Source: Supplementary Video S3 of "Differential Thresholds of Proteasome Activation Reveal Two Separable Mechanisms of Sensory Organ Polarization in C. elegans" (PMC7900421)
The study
The authors film living C. elegans embryos by spinning disk confocal microscopy to ask how the sensory organs of the head, including the paired amphid (AM) organs, take shape and reach their places, and use laser ablation and RNAi to test the mechanism.

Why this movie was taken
It is part of the description of normal development, with no ablation or RNAi. Embryos are wild type (label N2), from early lima bean to 1.5-fold stage. Green is PAR-6, an apical polarity marker that labels sensory organ pores and the apical lumen of tubular organs such as pharynx and intestine. Magenta is VAB-10 (its actin-binding domain, mCherry-tagged), marking the epidermis. Four panels: left, lateral views; right, head-on views; top, an earlier phase of head enclosure by the epidermis; bottom, a later phase. White line: epidermal front. White arrowheads: AM pores. The printed clock runs from 00:00 to 00:48 (apparently h:min, about 2 min per frame) in every panel. Scale bar 5 µm.

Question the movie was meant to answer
Where are the AM pores relative to the edge of the epidermis, and how do the positions of the two compare over time?

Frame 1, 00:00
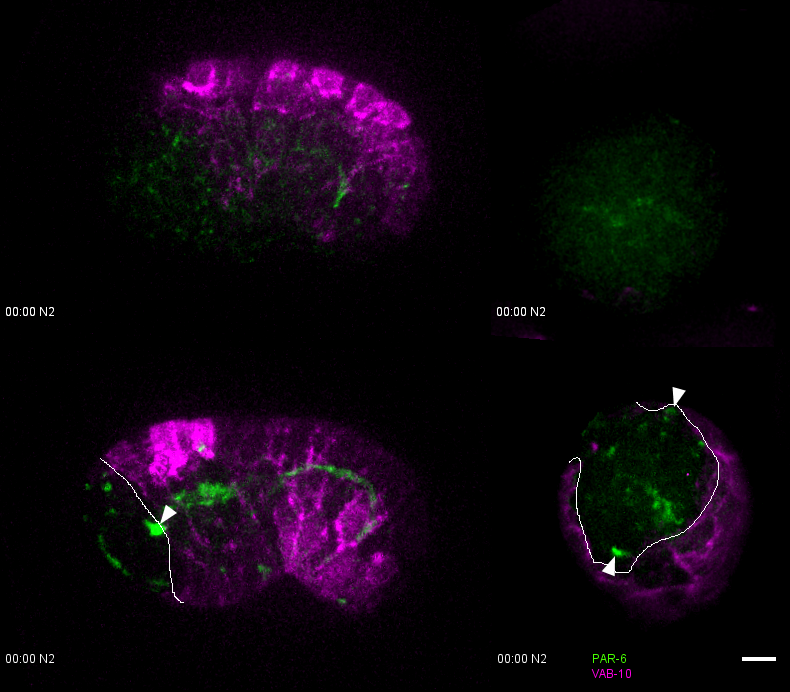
In the C. elegans embryo, each of the two amphids bundles the dendrite tips of twelve sensory neurons with a sheath and a socket glial cell, and their apical surfaces gather at a pore that must end up at the nose. Meanwhile the epidermis, born mainly dorsally, spreads over the embryo and then forward to enclose the head. The movie asks whether pores and epidermal edge keep the same relative position. Staying together would fit attachment, with the skin perhaps towing the pores; drifting apart would argue for independent movement. Co-movement alone could not prove towing, which is why ablation and RNAi are needed.

In the earlier embryo, VAB-10-marked epidermal cells still lie mostly along the dorsal side and the head is uncovered. PAR-6 there is scattered, with one short streak deeper in the body, probably the forming gut lumen, and no pore is marked yet. In the later embryo, which has begun to bend ventrally, PAR-6 outlines a continuous intestinal lumen and a broader pharyngeal patch. The epidermis has reached the back of the head, and the amphid's compact PAR-6 focus sits right at its front. Head-on, the epidermis surrounds a still-open head, with both pores at or just inside its margin, one much fainter.

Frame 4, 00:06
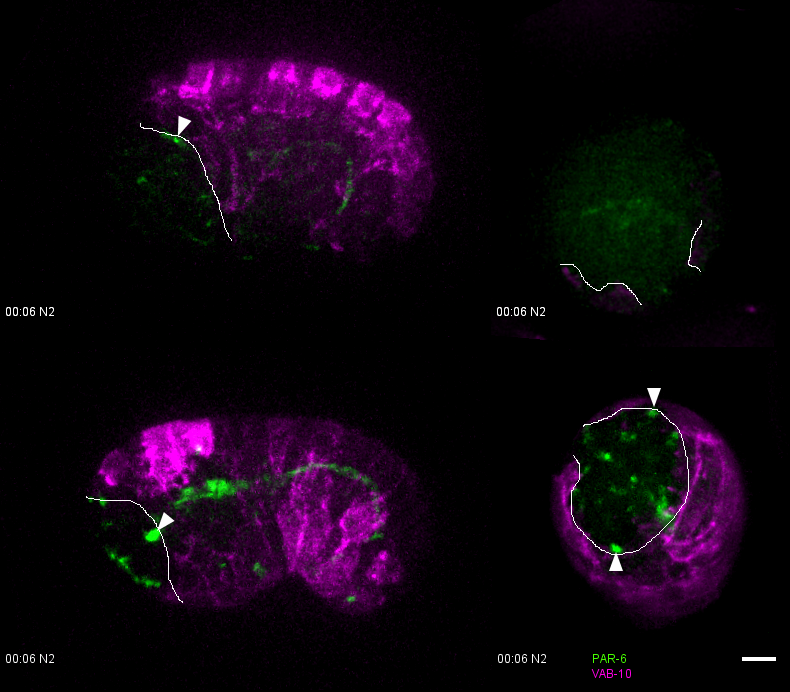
The head epidermis is closing in on the nose, and the amphid pores stay at its edge. In the later embryo, the front moves fastest dorsally, where a VAB-10-marked cell now reaches nearly to the nose. Laterally, the front and its pore barely shift. Head-on, the opening narrows and rounds, with one side advancing about 4 µm in 6 min. One pore slides about 3 µm along with the rim. The brighter one hardly moves: the margin, which lay slightly beyond it, comes up to meet it. So contact is maintained or tightened here, but towing is not yet visible for that pore.

In the earlier embryo, a faint PAR-6 focus has been marked at the lateral epidermal front since 00:02, suggesting the pairing begins as the amphid's apical surface first assembles. Head-on, the skin is only entering view, with no pore marked.

Other PAR-6 foci sharpen across the later embryo's uncovered head, probably the apical tips of other sensory organs.

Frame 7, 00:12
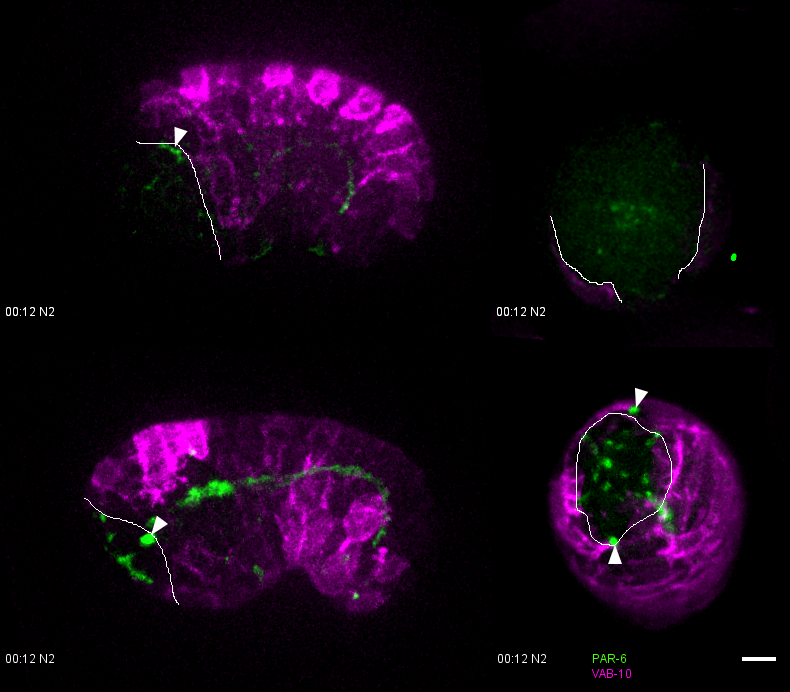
The epidermis keeps closing over the head, and the amphid pores now move with its edge. In the later embryo, the head opening narrows from about 18 to 14 µm, mostly in the first 2 min. The brighter pore, nearly stationary before, then advances about 1 µm inward together with the adjoining rim. This fits pore-to-skin attachment, but shared movement cannot say which pulls. The other pore slides about 3 µm sideways and from 00:08 lies about 1 µm behind the traced edge, so the pairing tolerates a small offset; curvature at the head's margin may exaggerate it. Near the brighter pore, a faint VAB-10 lobe already reaches inside the traced rim from the dorsal side, so some skin is ahead of the line. Where the dorsal rim crosses a broad PAR-6 patch, it is probably only passing over the pharyngeal lumen deeper in the head, which says nothing about pore coupling.

Laterally, dorsal epidermis descends up to 3 µm between nose and pore, while the pore shifts about 1 µm with its stretch of the front.

In the earlier embryo, the front extends ventrally and the amphid's PAR-6 focus moves about 1.5 µm with it, becoming a short streak still touching it, probably continuing apical assembly. Head-on, skin flanks more of the head, but no pore is marked.

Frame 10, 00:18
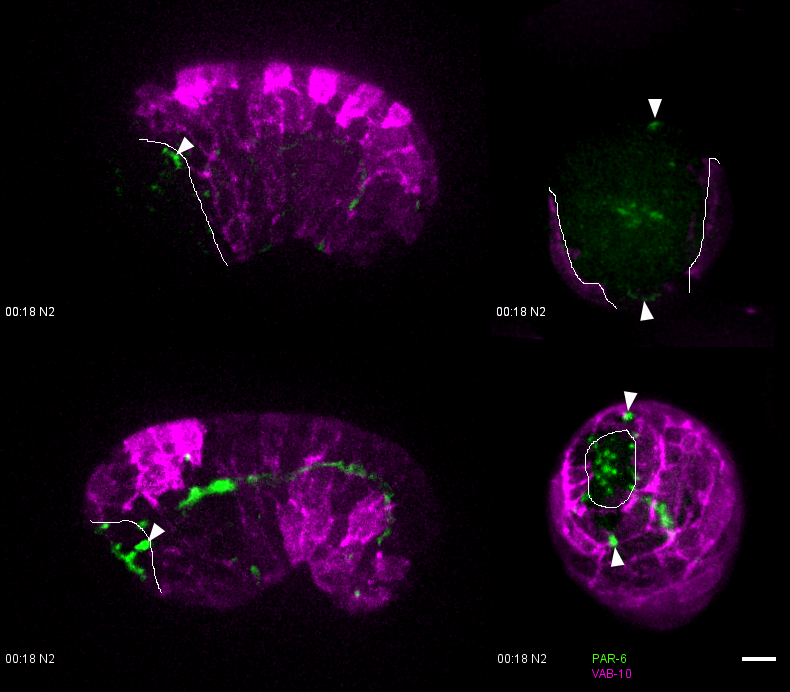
Epidermis now closes across in front of the brighter amphid pore, leaving the pore behind the leading edge without losing its local skin contact. In the later embryo, by 00:14 a faint VAB-10 band spans the head about 5 µm ahead of this pore, still inside the traced line, and encloses a VAB-10-free pocket. By 00:16 the traced edge has moved up to that band, which accounts for its sudden 5 µm jump past a nearly still pore. The pocket is about 4 µm across at 00:16, with the pore at its base, and its area roughly halves by 00:18. In other work the amphid tips sit in an indentation of the leading hyp5 cell [PMC6400498]; this pocket is probably that indentation being closed off. Pore and free edge separate, then, but attachment to the skin need not have failed.

The opening shrinks from about 14 by 19 to 7 by 11 µm, nearly all by 00:16, then pauses. The other pore moves about 1 µm and trails by about 2 µm. PAR-6 foci within the opening crowd together, probably sensory tips being gathered toward the nose. Laterally, the front descends about 3 µm near the nose, yet the pore, shifting about 1 µm, still touches it.

In the earlier embryo, the lateral pairing persists. Head-on, both pores become marked from 00:16, but lie where no edge is traced, so contact cannot be judged there.

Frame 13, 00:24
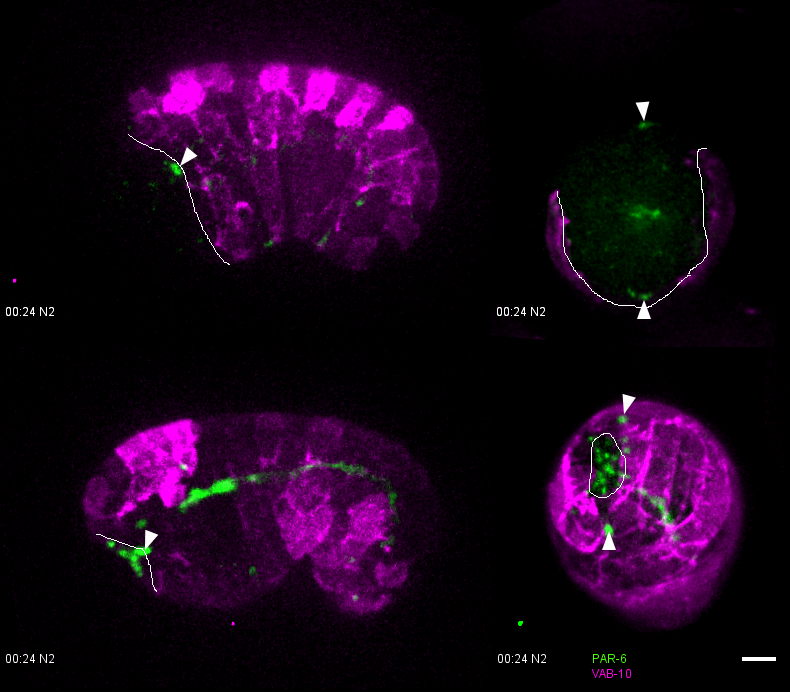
The amphid pores resume travelling with the epidermis, now trailing its leading edge by a nearly constant distance. Head-on in the later embryo, the opening shrinks more slowly, from about 7.5 by 11 to 5.5 by 9.5 µm. The brighter pore advances nearly 2 µm toward it, mostly by 00:22, staying just under 5 µm behind. The other shifts about 1 µm, mainly sideways with the narrowing opening, and still trails by about 2 µm. The VAB-10-free pocket ahead of the brighter pore shrinks to a slit about 1.5 µm wide by 00:22, and by 00:24 VAB-10 signal covers it at roughly half the level of the neighbouring skin. The epidermis is therefore sealing in front of a pore that advances with it, as expected if the pore keeps its local epidermal contact. Coupling remains plausible, though towing is unproven.

Laterally, front and pore descend together by about 1.5 µm, and the exposed PAR-6 foci compact.

In the earlier embryo, the amphid streak condenses into a compact focus as it shifts between 1.5 and 2 µm ventrally with the front, probably as its apical surfaces gather. Head-on, the traced edge reaches one pore at 00:22 and lies within about 1.5 µm of it at 00:24, but that stretch carries little VAB-10, so its position is uncertain; the other pore still has none beside it.

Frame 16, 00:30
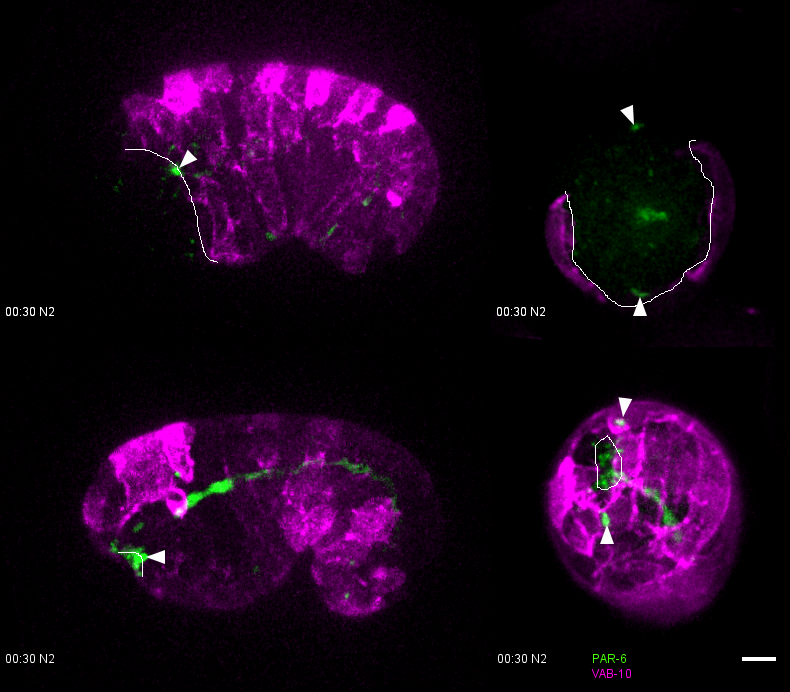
The epidermis is in slow final closure around the later embryo's nose, and both amphid pores travel with it. Head-on, the opening shrinks steadily from about 5.5 by 9.5 to 4 by 8 µm. The brighter pore and its facing edge each advance just over 1 µm, keeping the lag near 4.5 µm. The other pore shifts about 0.5 µm and still trails by 2 µm. VAB-10 signal now crosses much of the former slit ahead of the brighter pore and rings the other, so the pores probably sit at local junctions within the sheet. Coupled travel is supported, but not who pulls.

Laterally, ventral skin advances nearly 3 µm toward the nose while the pore shifts under 1 µm at the edge. Several PAR-6 foci now lie outside the traced opening. A VAB-10-bright lobe near the front of the pharyngeal lumen rounds into a ring, of unclear identity.

In the earlier embryo, the dorsal front descends about 2 µm past a nearly still pore, which keeps contact. Head-on, one pore still lacks a traced edge beside it.

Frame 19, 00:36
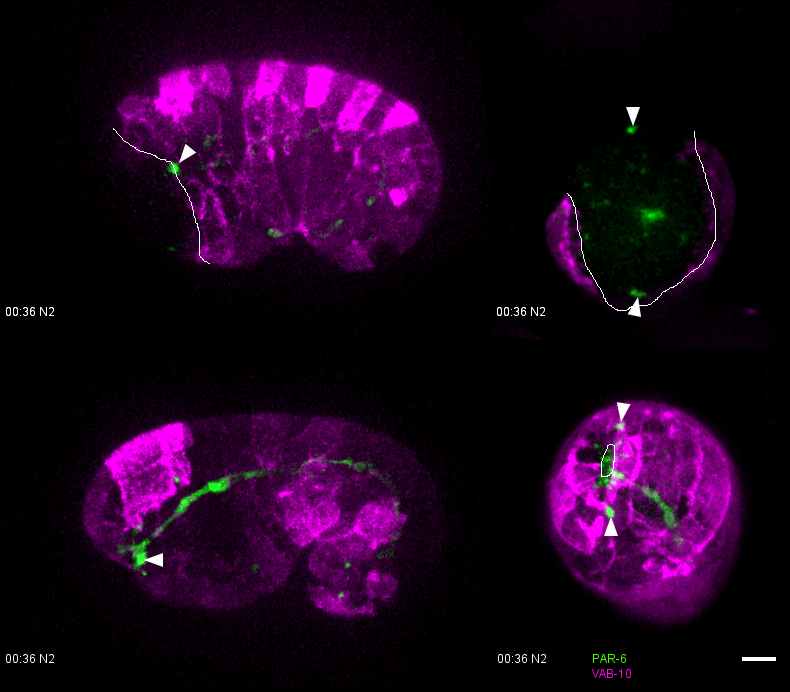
The foregut now links up with the nose as the head opening nears closure. In the later embryo, PAR-6 extends forward from the pharyngeal lumen by about 7 µm, half of it in the last 2 min, and joins the apical patch beside the amphid pore. From other work, arcade cells polarise to bridge pharynx and epidermis; they probably do so here, though lumen moving into focus could contribute. The VAB-10 ring is gone by 00:32, so it was transient or left the plane.

Head-on, the opening shrinks from about 4 by 8 to 2 by 5 µm. The brighter pore advances about 1.3 µm and the other 0.6 µm, bringing them closer together, but their facing edges advance about 1.9 and 1.2 µm. Both lags therefore widen slightly: pores travel with the closing sheet, not rigidly with its free edge. Laterally, no front is traced after 00:30, so contact cannot be judged.

In the earlier embryo, the compact pore stays on the lateral front, with little net movement.

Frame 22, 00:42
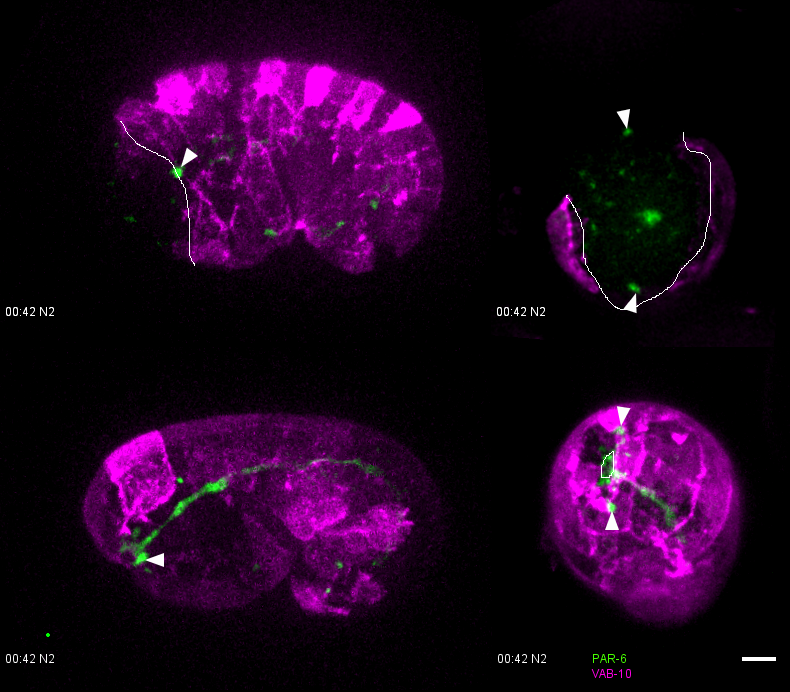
The head opening is almost closed in the later embryo and its edge nearly stops, but the amphid pores keep moving inward more slowly. Head-on, the opening barely changes until 00:40, then ends at about 2 by 4 µm because one side advances about 1 µm. The pores each drift inward by about 0.7 µm and together converge from roughly 12.5 to 11.5 µm apart, against about 2 µm of convergence in the previous interval; lags end near 4.5 and 3 µm. Pores slowing as the sheet slows fits coupling, but the single-pore movements are close to tracing error. The PAR-6 link between foregut and nose persists, making real continuity likelier than a passing focal effect.

In the earlier embryo, the ventral front advances between 1 and 2 µm while the lateral pore stays on it. VAB-10 resolves into longer lines across the lateral epidermis, probably actin gathering along cell borders as cells elongate. Head-on, the two pores also come together, from about 24 to 23 µm apart. One lies about 2.5 µm ahead of the traced edge, but that stretch carries little VAB-10 signal, so the gap cannot show whether contact has loosened; the other pore still has no edge beside it.

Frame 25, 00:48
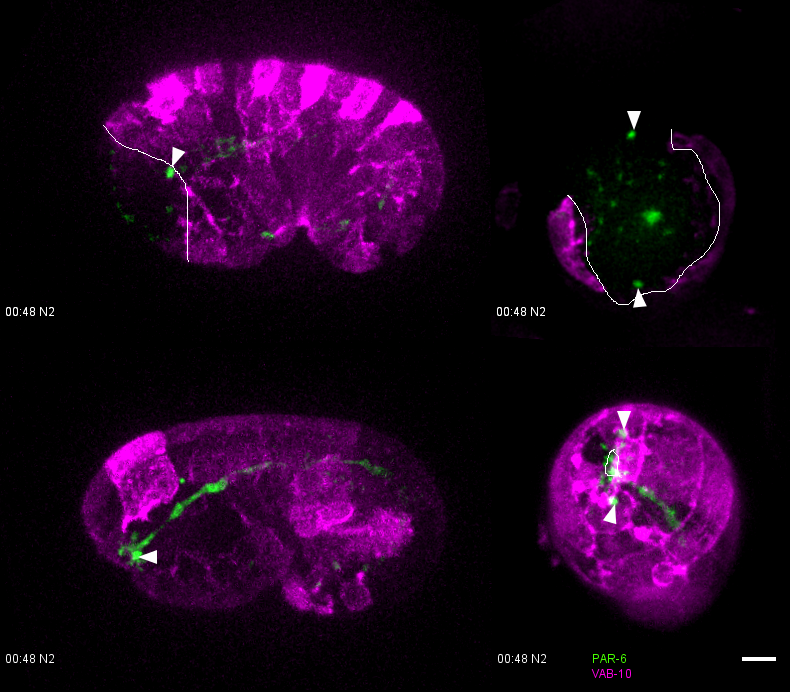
The amphid pores make their last small moves toward the nose while the later embryo's head opening stays at about 2 by 4 µm. Head-on, the two pores converge steadily, from about 11 to 10 µm apart, so their lags shorten to roughly 4 and 2.5 µm. Pores advancing behind a nearly still edge probably reflect the sheet contracting around them, but independent movement is also possible. PAR-6 still links foregut to nose.

In the earlier embryo, the pores converge too, from about 23 to 22 µm apart, completing a steady approach from 25 µm at 00:20. Laterally, the traced dorsal front swings up and then ends more than 2 µm lower, so part of that shift may be tracing; the pore moves about 1 µm forward and ends just ahead of the edge. Inside, PAR-6 gathers into a longer streak, probably the early pharyngeal midline. Head-on, one pore's gap to the edge swings between about 1.5 and 3 µm from frame to frame, too unsteady to report contact.

Overall, pores start at the front and later trail it, moving broadly with the epidermis. That supports coupling, while only perturbation can test towing: in other work, elt-1 RNAi, which blocks epidermal migration, prevents amphid dendrite extension although the neurons still assemble [PMC6400498].

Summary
Each amphid gathers the tips of its neurons and glia at a PAR-6-rich pore, while the epidermis spreads forward to enclose the head. In the earlier phase, the head starts uncovered. A pore is marked at the lateral epidermal front from 00:02, lengthens into a streak by 00:12 and becomes compact by 00:24. It then stays on or within about 1 µm of the front. Head-on, the two early pores approach steadily, from about 25 µm apart at 00:20 to 22 µm at 00:48.

In the later phase, both pores start at the rim of a head opening about 20 by 25 µm. The opening shrinks to 14 by 19 µm by 00:12, drops to about 7 by 11 µm by 00:16, and then closes slowly to 2 by 4 µm at 00:48. Over the same period the pores approach each other, from about 21 to 10 µm apart. From 00:14 skin crosses ahead of the brighter pore and encloses a VAB-10-free pocket, which is largely sealed by 00:24; the pore sits at the pocket's base and then follows within the sheet. By 00:36 PAR-6 also links the foregut to the nose. Coordinated movement fits pore-to-skin coupling, but does not show which tissue pulls.

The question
The movie answers this partly. Laterally the answer is clear: the pore sits at the epidermal front and shifts with it, in the earlier phase from 00:02 to 00:48 and in the later phase from 00:00 to 00:30, after which no front is traced. Head-on, the later phase shows two regimes. Both pores lie at or near the rim from 00:00 to 00:12. By 00:24 they trail it by just under 5 and about 2 µm, and at 00:48 by about 4 and 2.5 µm, while still moving inward. The change comes when skin closes ahead of the brighter pore, and the traced edge moves to that new front; it need not mean that the pore let go of its neighbouring skin. In the earlier head-on view, one pore has no edge traced beside it, and the edge drawn beside the other crosses a stretch with little VAB-10, so contact cannot be judged there. Pores and epidermis therefore advance together overall, but the pores do not stay at the free edge. Towing by the skin is supported by other evidence: elt-1 RNAi, which blocks epidermal migration, stops amphid dendrite extension [PMC6400498], and in this study's ablation movie pores beside damaged epidermis stay behind while those on the other side advance.

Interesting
1. Between 00:14 and 00:24 skin bridges ahead of the brighter pore, and a pocket about 4 µm across shrinks to a slit and fills. It may be the indentation of hyp5 in which amphid tips were described [PMC6400498], closing over while the pore keeps local contact. Confidence is fairly high for the pocket and moderate for its identity, because projection could stack cells at different depths. Imaging a junction marker such as DLG-1 with PAR-6 through these minutes would test this.

2. The later pores converge steadily, from about 18.5 µm apart at 00:18 to 10.4 µm at 00:48, and by about 1 µm over the last 6 min although the opening barely changes. The sheet may be contracting around them, or the pores may have their own pull. Confidence is good for the convergence and low for its cause. Laser cuts ahead of or behind a pore, with recoil measured, would separate these.

3. PAR-6 joins the foregut to the nose by 00:36, as the head opening nears closure. The two events may be coordinated, probably through arcade cell polarisation. The link is fairly secure because it persists, but coordination is a guess. Delaying enclosure while imaging the arcade cells would test it.

